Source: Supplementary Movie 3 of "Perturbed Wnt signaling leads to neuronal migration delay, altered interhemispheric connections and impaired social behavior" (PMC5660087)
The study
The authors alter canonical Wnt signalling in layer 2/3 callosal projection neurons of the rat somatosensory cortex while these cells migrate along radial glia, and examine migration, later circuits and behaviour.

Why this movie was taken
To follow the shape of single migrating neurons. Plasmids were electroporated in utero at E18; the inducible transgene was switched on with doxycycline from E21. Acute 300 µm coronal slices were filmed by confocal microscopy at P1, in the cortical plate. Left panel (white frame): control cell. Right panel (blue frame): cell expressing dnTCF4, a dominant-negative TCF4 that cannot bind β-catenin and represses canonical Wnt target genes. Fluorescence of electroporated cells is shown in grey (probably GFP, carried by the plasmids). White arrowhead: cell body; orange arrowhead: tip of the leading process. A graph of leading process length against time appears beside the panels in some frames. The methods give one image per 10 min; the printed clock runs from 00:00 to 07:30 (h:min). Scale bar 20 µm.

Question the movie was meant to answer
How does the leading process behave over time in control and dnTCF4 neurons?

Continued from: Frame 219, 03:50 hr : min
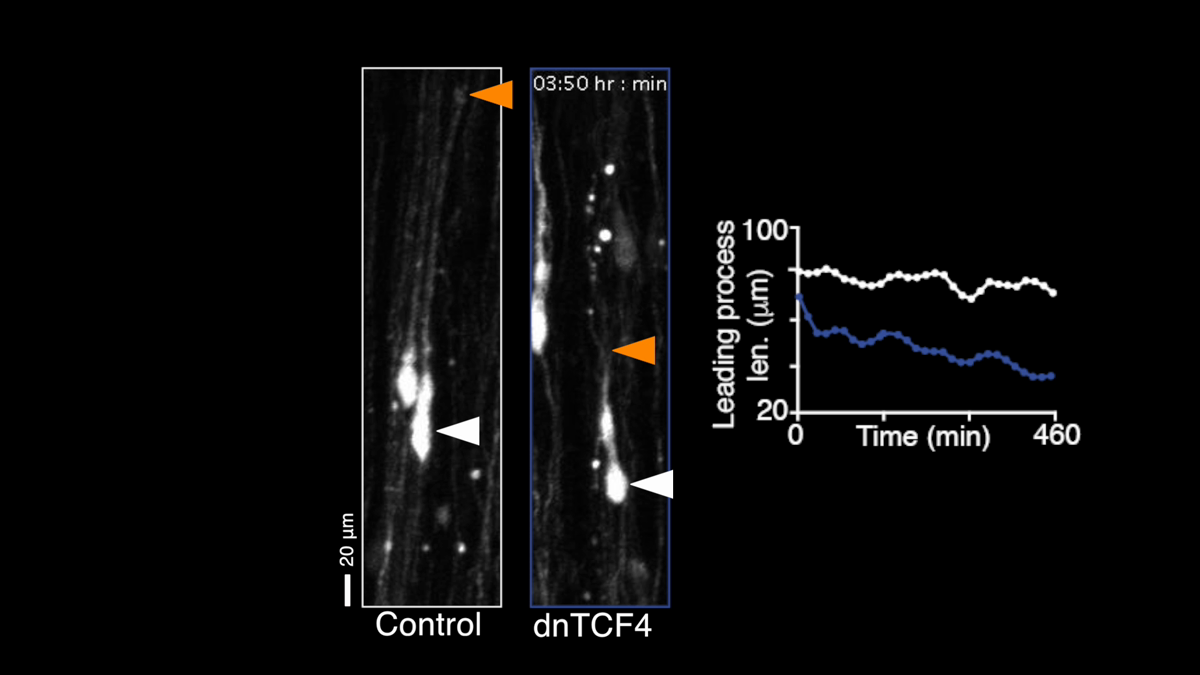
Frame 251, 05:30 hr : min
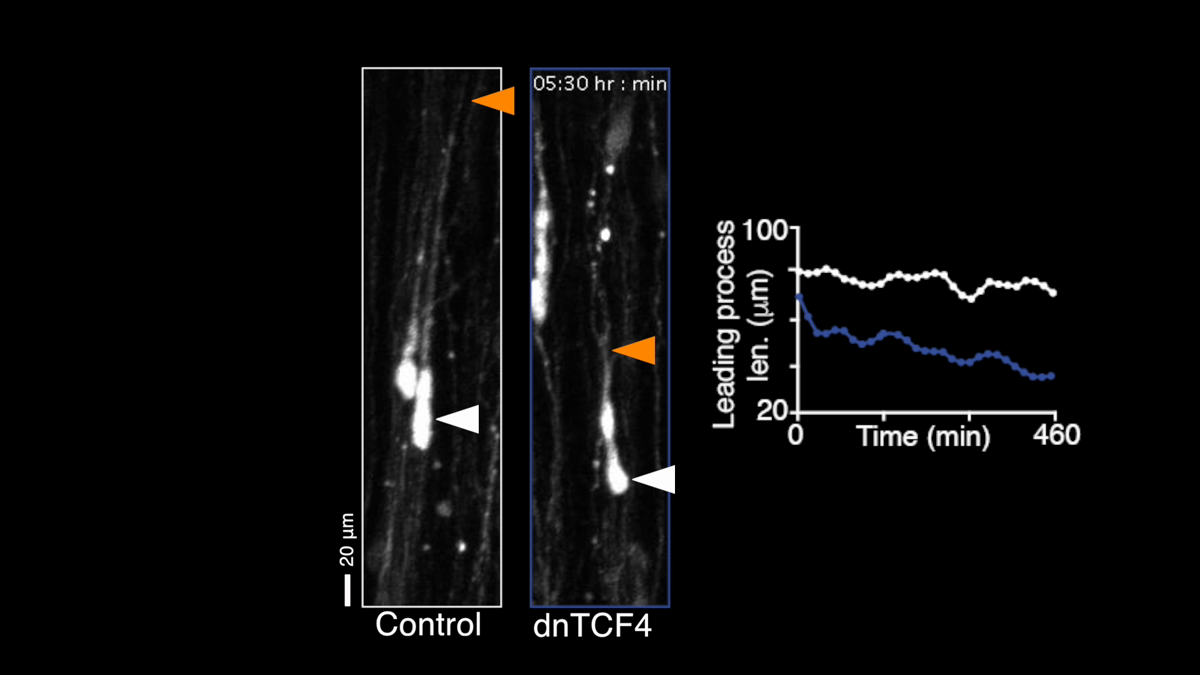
The control neuron gathers up its rear while its front holds, so the cell body becomes compact, rising roughly 7 µm at the back, mostly after 04:40. Its tip no longer gains ground: the outermost stretch dims and a rounded ending at 05:00 lies slightly behind the earlier knob, as the marker does. The graph dips from about 79 to 69 µm, then partly recovers to roughly 73, so control length fluctuates, probably because tip growth pauses while the soma advances.

The control also branches. A fine side branch leaves its process just ahead of the swelling at 04:30, extends obliquely and is brightest around 05:00–05:10, then thins but remains at 05:30. Side branching is therefore not unique to dnTCF4.

The dnTCF4 soma creeps up about 5 µm and elongates into the neck behind an almost stationary swelling, consistent with an unlabelled nucleus starting forward. Its process shortens slightly (about 47 to 44 µm), again from behind. The fork extends beyond the marked tip as fine strands, so the measured end may be a branch point. The dim cell glides some 65 µm pia-ward in the dnTCF4 slice, so the tissue still supports fast migration.

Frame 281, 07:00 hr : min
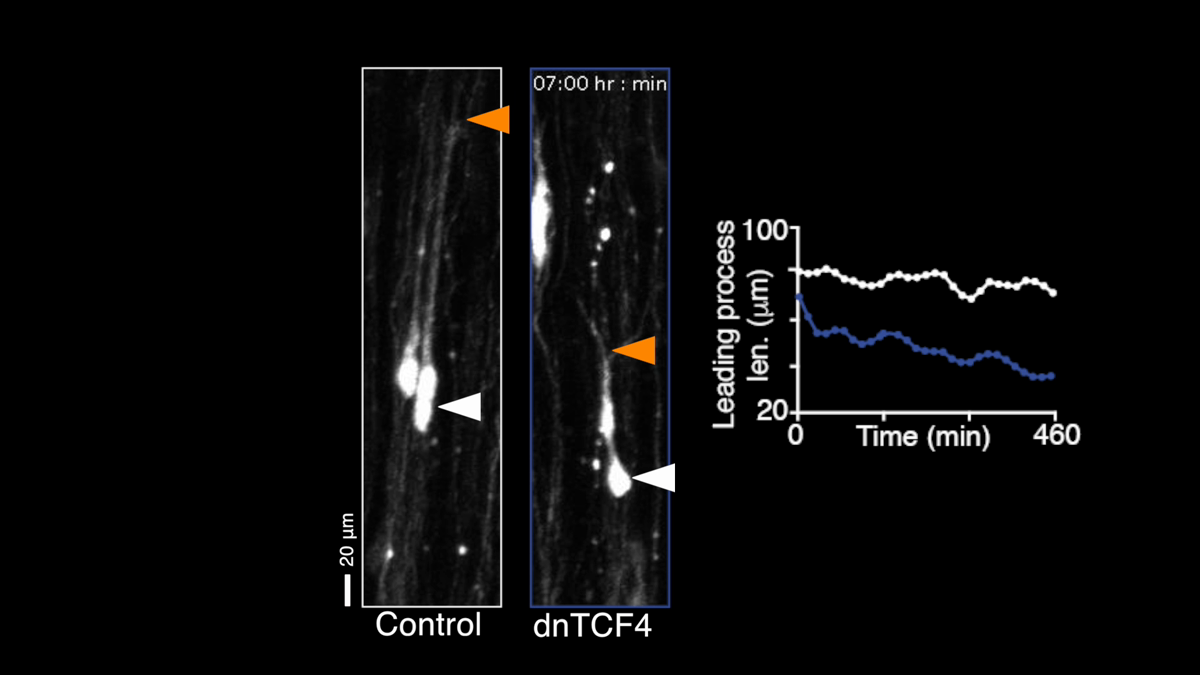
The dnTCF4 neuron has almost stopped translocating but keeps remodelling its process. Its rear gains no ground, the soma rounds up, and a narrow neck again separates it from the swelling. Beyond the marked tip, a short side-bent strand at 06:30 weakens, then a longer oblique strand is visible at 07:00. This strengthens the case that the marker sits at a branch point, although a change of focus could alter what is visible. The graph falls from about 44 to 35 µm while both markers barely move, so this interval does not visibly show retraction or consumption by the soma.

The bright neighbour, probably also expressing dnTCF4, pulls its two-part body into one compact soma and raises its rear some 35 µm, consistent with nucleokinesis.

The control soma creeps at first, then pulls up its rear mainly after 06:40, by about 10 µm. Its tip marker falls back at the same time, to a faint splayed ending that may be a growth cone, but the graph stays near 74–77 µm. Repositioning is likelier than abrupt retraction.

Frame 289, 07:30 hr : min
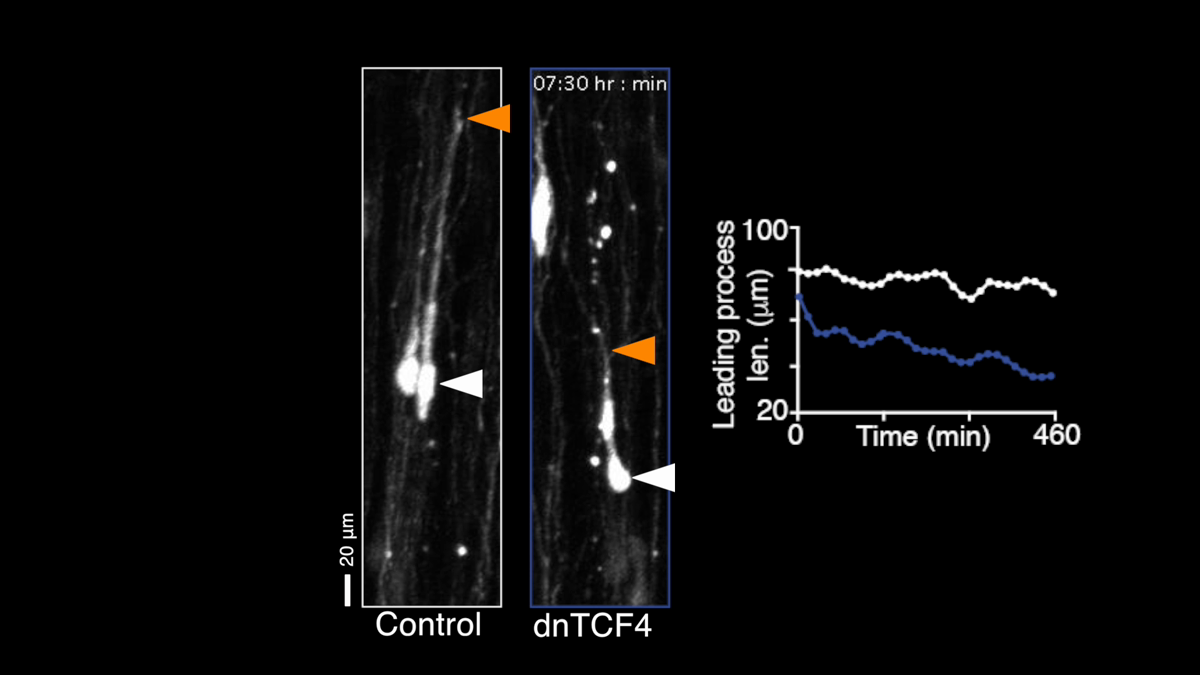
The control neuron is still drawing its soma into a process whose tip stays put. Its rear rises about 7 µm, spread over the half hour, and narrows while the front of the soma hardly moves. The shaft just ahead thickens and brightens, probably as cytoplasm gathers for the next swelling. A bright spot at the marked tip now suits a process ending better than the earlier splayed shape, and it does not visibly advance, in line with the graph's late dip toward 72 µm.

The dnTCF4 soma barely moves. The oblique strand beyond its marked tip breaks down to a bead with faint remnants, and the shaft below thins and beads while the swelling stays bright. This suggests distal withdrawal or instability, though focus could contribute. Its neighbour still gains about 6 µm.

Over the movie, measured length falls about 12% in the control but is nearly halved in dnTCF4. The control achieves this by moving both ends roughly 110 µm pia-ward, whereas the dnTCF4 soma climbs about 55 µm toward a fixed marked tip. Repressed Wnt targets probably impair tip extension more than somal pulling, but one cell per condition cannot establish that.

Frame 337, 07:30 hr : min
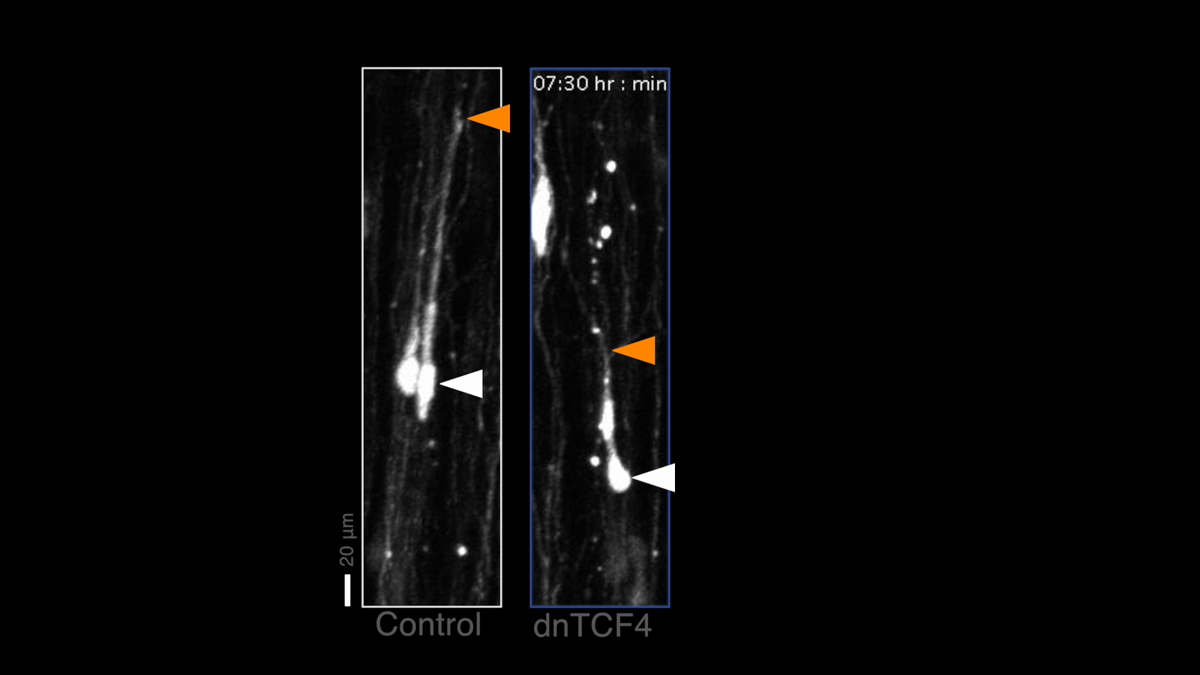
Neither neuron changes over this interval. The clock stays at 07:30, and both cells keep the same somata, processes and marked tips, so this is the same moment held on screen and says nothing about a pause in migration.

The held view does allow one check. The control's marked process is about twice as long as that of the dnTCF4 neuron, matching the final graph values of roughly 72 and 36 µm. However, measured between the arrowheads, the scale bar makes both about 2.2–2.3 times longer than the graph does, so scale-bar distances should not be compared directly with graph lengths.

Both neurons end bipolar, with a process pointing pia-ward. The dnTCF4 cell still has a swelling ahead of its soma, so it looks organised for another step, but its marked process is short and beaded. Reduced Wnt target transcription probably weakens extension and upkeep of the process rather than abolishing polarity, though one cell per condition cannot show this.

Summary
Callosal projection neurons climb toward the pia by extending a leading process and drawing the cell body into it in steps. A swelling forms ahead of the soma, and the rear then contracts. In other studies growth-cone traction extends the process, and centrosome, microtubules and actomyosin move the nucleus [PMC7490296]; none is labelled here. The control soma stepped into its swelling between 00:20 and 00:40, moved up again between 01:20 and 03:00, gathered its rear by 05:30, and was narrowing with a thickened shaft at 07:30. Its process tip, often a bright club or knob, advanced too, fastest between about 00:50 and 02:10, then held its ground after 03:50. Soma and tip each covered roughly 110 µm by the scale bar, and measured length went from about 82 to 72 µm. The dnTCF4 neuron also moved its soma, but its rear covered about half the distance (55 µm), and its swelling and neck came and went without a comparable advance. Its marked tip stayed put while the soma approached, mostly in the first 30 minutes and again around 03:00–03:30. Side branches appeared and vanished, and after 05:30 the soma almost stalled. Both cells stayed bipolar.

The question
The movie answers this largely, for one cell each. The control's leading process is maintained because its tip grows as the soma climbs, with modest fluctuations. The dnTCF4 process shortens progressively, from about 70 to 36 µm on the graph, and becomes thin and beaded beyond the swelling. Frames 00:00, 02:20, 05:30 and 07:30 show the soma closing on a fixed marked tip, so failure to extend explains much of the loss. Arrowhead separation falls by only about a third, however, so the graph's late drop is not fully visible. The dnTCF4 marked end may be a branch point. The control's tip marker lagged its visible ending between about 00:50 and 01:30, and focus may affect how much of that faint process is seen. One cell per condition cannot establish that repressed Wnt targets cause the difference.

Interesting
First, the two ends of the cell come apart. The control tip runs ahead by about 35 µm in 30 minutes (00:50–01:20) while its soma barely follows; the dnTCF4 soma moves while its tip does not. Wnt targets may support growth-cone traction or adhesion more than nucleokinesis. I am moderately confident for these cells; filming labelled growth cones, centrosomes and nuclei in many neurons would test it.

Second, dnTCF4 twigs last about 10–20 minutes (00:40–00:50, 02:40–03:00), and strands appear beyond the marked tip near 07:00. The control also grows a side branch at 04:30, which is still visible at 06:30. Branching itself is therefore not specific to dnTCF4, but branch stability might be: weak microtubules or adhesion could make twigs collapse sooner. Confidence is low, because focus changes can mimic branches. Sparse membrane labelling with EB3 comets, in full z-stacks, would help.

Third, the bright neighbour in the dnTCF4 slice travels further than the marked control (about 140 µm), while the control's own neighbour moves about as little as the dnTCF4 cell. The variation is clear; its cause is not. Transgene dose, migratory stage or depth could matter. Correlating a dnTCF4 tag and a TCF reporter with speed cell by cell would test this.

